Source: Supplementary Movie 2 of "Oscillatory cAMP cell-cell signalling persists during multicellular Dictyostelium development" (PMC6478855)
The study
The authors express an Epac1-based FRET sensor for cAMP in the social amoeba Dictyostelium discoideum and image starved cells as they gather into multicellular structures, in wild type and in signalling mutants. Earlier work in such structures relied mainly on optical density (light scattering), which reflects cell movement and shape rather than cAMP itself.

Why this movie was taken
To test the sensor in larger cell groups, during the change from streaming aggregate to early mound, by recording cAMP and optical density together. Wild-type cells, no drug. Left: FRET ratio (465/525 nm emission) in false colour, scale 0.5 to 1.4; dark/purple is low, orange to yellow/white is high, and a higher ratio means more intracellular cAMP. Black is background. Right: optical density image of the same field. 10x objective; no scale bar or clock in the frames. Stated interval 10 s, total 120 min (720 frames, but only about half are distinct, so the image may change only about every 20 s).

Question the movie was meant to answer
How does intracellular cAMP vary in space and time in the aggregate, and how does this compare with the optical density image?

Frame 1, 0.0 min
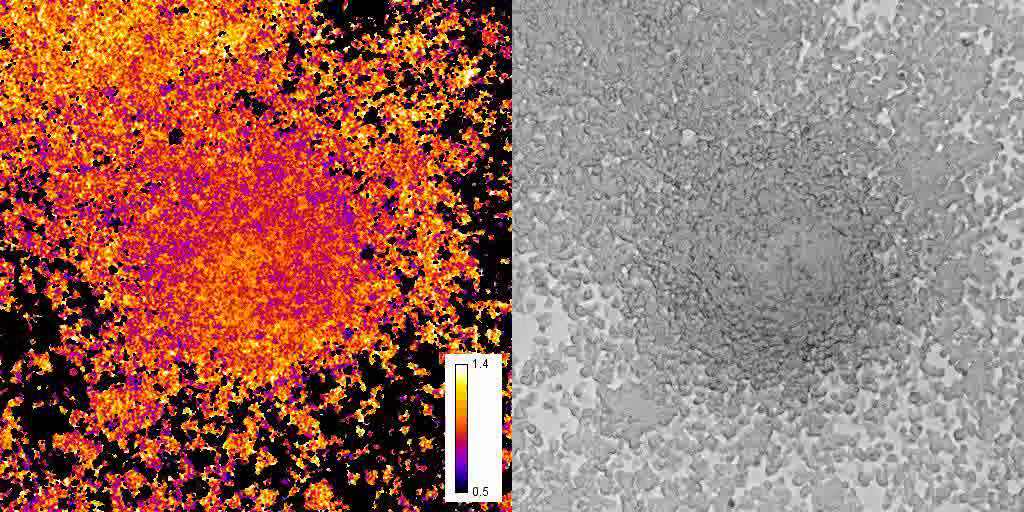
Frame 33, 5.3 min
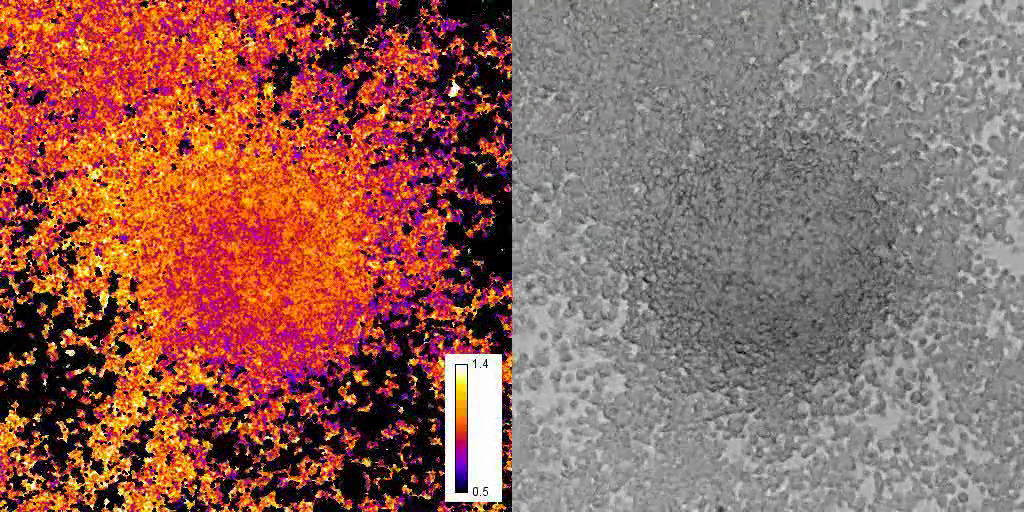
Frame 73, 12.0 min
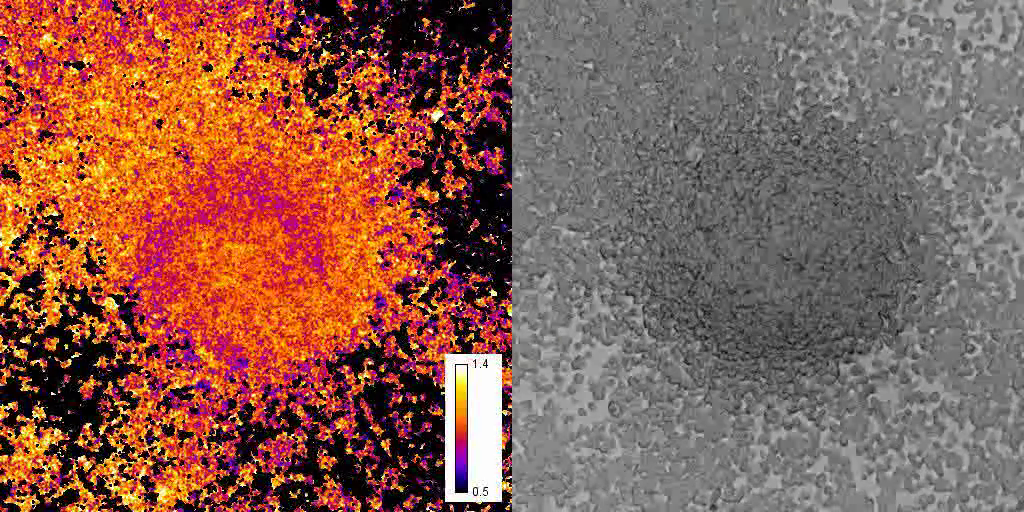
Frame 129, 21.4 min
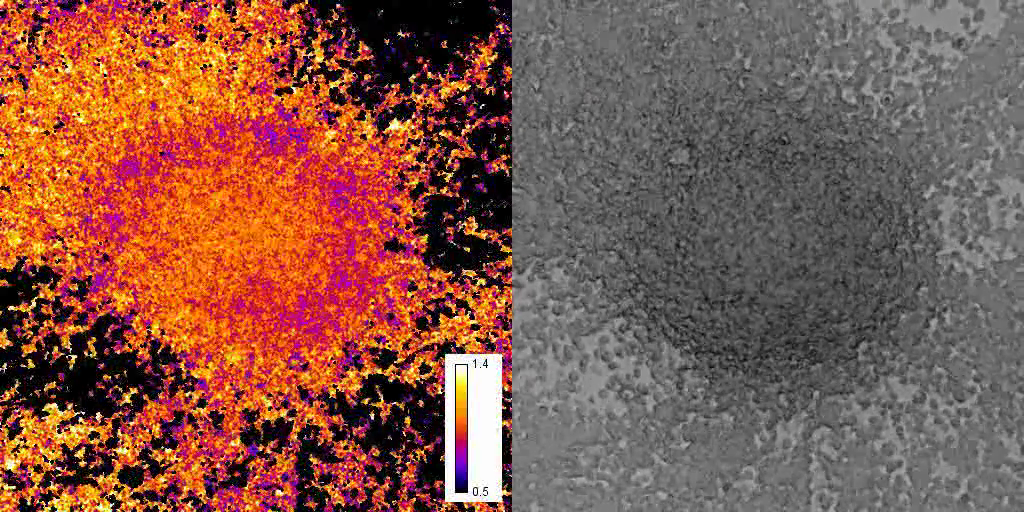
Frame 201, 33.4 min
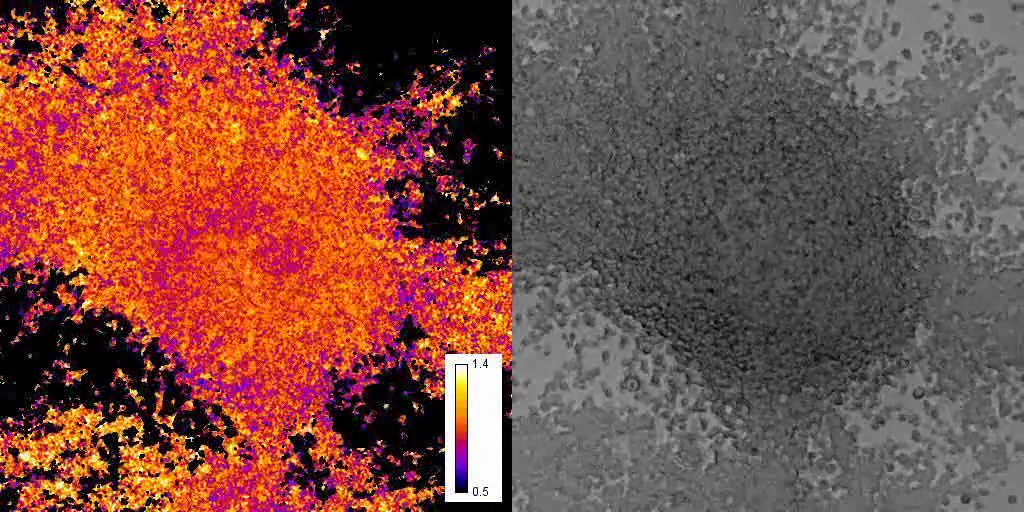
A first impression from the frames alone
Optical response grows about tenfold while the cAMP swing stays nearly constant. Seen (notes' measurements): the rotating optical density ripple rises from about 0.4% of mound brightness to nearly 5%, while the FRET swing stays near 0.08 after the first 20 min. Inference: the strength of the optical wave does not report the strength of the cAMP wave. The gain from cAMP to cell shape, movement or packing may rise as cells adhere and pile up, or a thicker, more ordered tissue may simply scatter light more. If general, optical amplitude cannot be used to infer cAMP signalling strength across development.

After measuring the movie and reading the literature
Tenfold optical wave growth mostly a display artefact
As a slime-mould mound forms, the brightness ripple that accompanies its cAMP waves seems to grow about tenfold, but most of that comes from dividing by a displayed brightness that darkens and has a black level subtracted; in grey levels the ripple grows about 1.6-fold, and about 1.7-fold relative to the cAMP sensor swing.

What could not be tested comes first: this is one aggregate, none of the five other movies opened pairs the two signals, and neither thickness nor first-hour camera counts are available.

When starved Dictyostelium cells gather into a mound, cAMP waves sweep the tissue and cells change shape and movement in time with them, giving a ripple in transmitted light. The first reader proposed that the ripple grows tenfold while the cAMP swing stays constant.

The percentages reproduce: ripple over displayed mound brightness goes from 0.33% to 4.67% over all covered blocks and 0.67% to 6.33% in the core. But most of this is the divisor. Across 152 core blocks, from 7.5 to 112.5 min, the median rise is 5.65-fold by displayed percentage but 1.64-fold in grey levels; over tenfold in 42 and 3 blocks respectively. Starting at 28.5 min, only 1 of 152 exceeds tenfold even by displayed percentage. Added test ripples were recovered.

Displayed brightness is not light intensity. Fig. 1c plots the aggregate in camera counts, and its FRET peaks match the movie's second hour (r=0.87). Counts fall by about a quarter while the displayed core nearly halves, so a black level worth roughly 64-97 grey levels was subtracted (figure read by eye; use in the first hour is inferred). Restoring 64 gives a 2.93-fold block rise, 3.9-fold core-wide.

The cAMP swing is similar at both ends (0.051) but not constant: 0.044 at 63.5 min, 0.031 at 88.5 min. Two intervals disagree. From 63.5 to 88.5 min FRET falls in 144 of 152 blocks while the ripple edges up, so ripple per FRET rises in 134 of 152 (x1.58); this supports the reader's weaker claim that optical amplitude is not a simple measure of cAMP amplitude. From 88.5 to 112.5 min, as the period returns to 2.3 min, FRET rises in 152 of 152 and the ripple in 135 of 152, and the ratio is level (x0.92). Overall, ripple per FRET rises 1.68-fold, up in 122 of 152.

The ratio change is seen; its cause is untested. Thickening tissue, wave ordering, irregular waves near 90 min and a stronger cell response all remain possible.

The paper plots both signals but the passages read discuss only lag and waveform. That optical density mixes cAMP level with shape response is already in print for latrunculin-treated cells (PMC4938087). I score the tenfold claim as a normalisation artefact with a small, unexplained residual.

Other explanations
(a) A true gain in cell shape, motility or packing response per unit cAMP: about 25% for some contribution to the residual, under 3% for tenfold. For: OD/FRET up in 134 of 152 blocks from 63.5 to 88.5 min. Against: it does not rise further to 112.5 min (x0.92); thickness changes too; FRET amplitude at 85-92 min is partly lowered by irregular waves and changing period inside the window (traces), and sensor calibration is unknown.
(b) Thickness and scatter: about 40% as main cause of the residual. For: apparent optical density rises 0.24 to 0.49. Against: dividing by it leaves 1.9x, and OD/FRET is flat from 28.5 to 63.5 min (x1.02).
(c) Early wave disorder lowering the core-wide early value: supported as a contributor; core-wide locked OD 0.92 against 1.20 with local locking at 7.5 min. It does not explain the rise after 63 min.
(d) Lamp dimming, so background is the divisor: gives 3.7x (0.57 to 2.13%), or about 3.1x with offset restored, not tenfold.
(e) Refocus or file join at 60 min (background 114 to 110, mound 55 to 60 in one frame): real, ripple nearly unchanged across it.

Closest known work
Nearest: PMC4938087 (opened). It says optical density reflects periodic shape change, so it 'cannot discriminate between decrease in the level of cAMP and that of a cell shape change'. Same general caution, for latrunculin on agar. Left as new: only a measured 1.7-fold change of OD/FRET with time in one aggregate, cause untested.
PMC6478855 (source; passages, Fig. 1, supplement opened): same data plotted in Fig. 1c; amplitude ratio not discussed in passages read.
PMC6345914 (opened): cAMP waves agree with earlier OD waves; period shortens in loose mounds and lengthens in tight mounds, as here. No OD amplitude comparison in passages read.
PMC11829771 (opened): GtaC shuttling amplitude falls as cAMP frequency rises; only loosely related.
Siegert & Weijer 1989 and Rietdorf 1996 not opened.

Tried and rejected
Multiplicative against additive dimming from mound = 1.04 x background - 58: suggests an additive part but confounded by thickening. Background cell texture as contrast ruler: inconclusive. Clipping at black: under 0.4% of pixels at frames sampled. Other movies as controls: no paired signals seen. My first view, that the interpretation was wholly unsupported, was dropped after the block count: FRET fell in 144 of 152 blocks from 63.5 to 88.5 min while OD held.

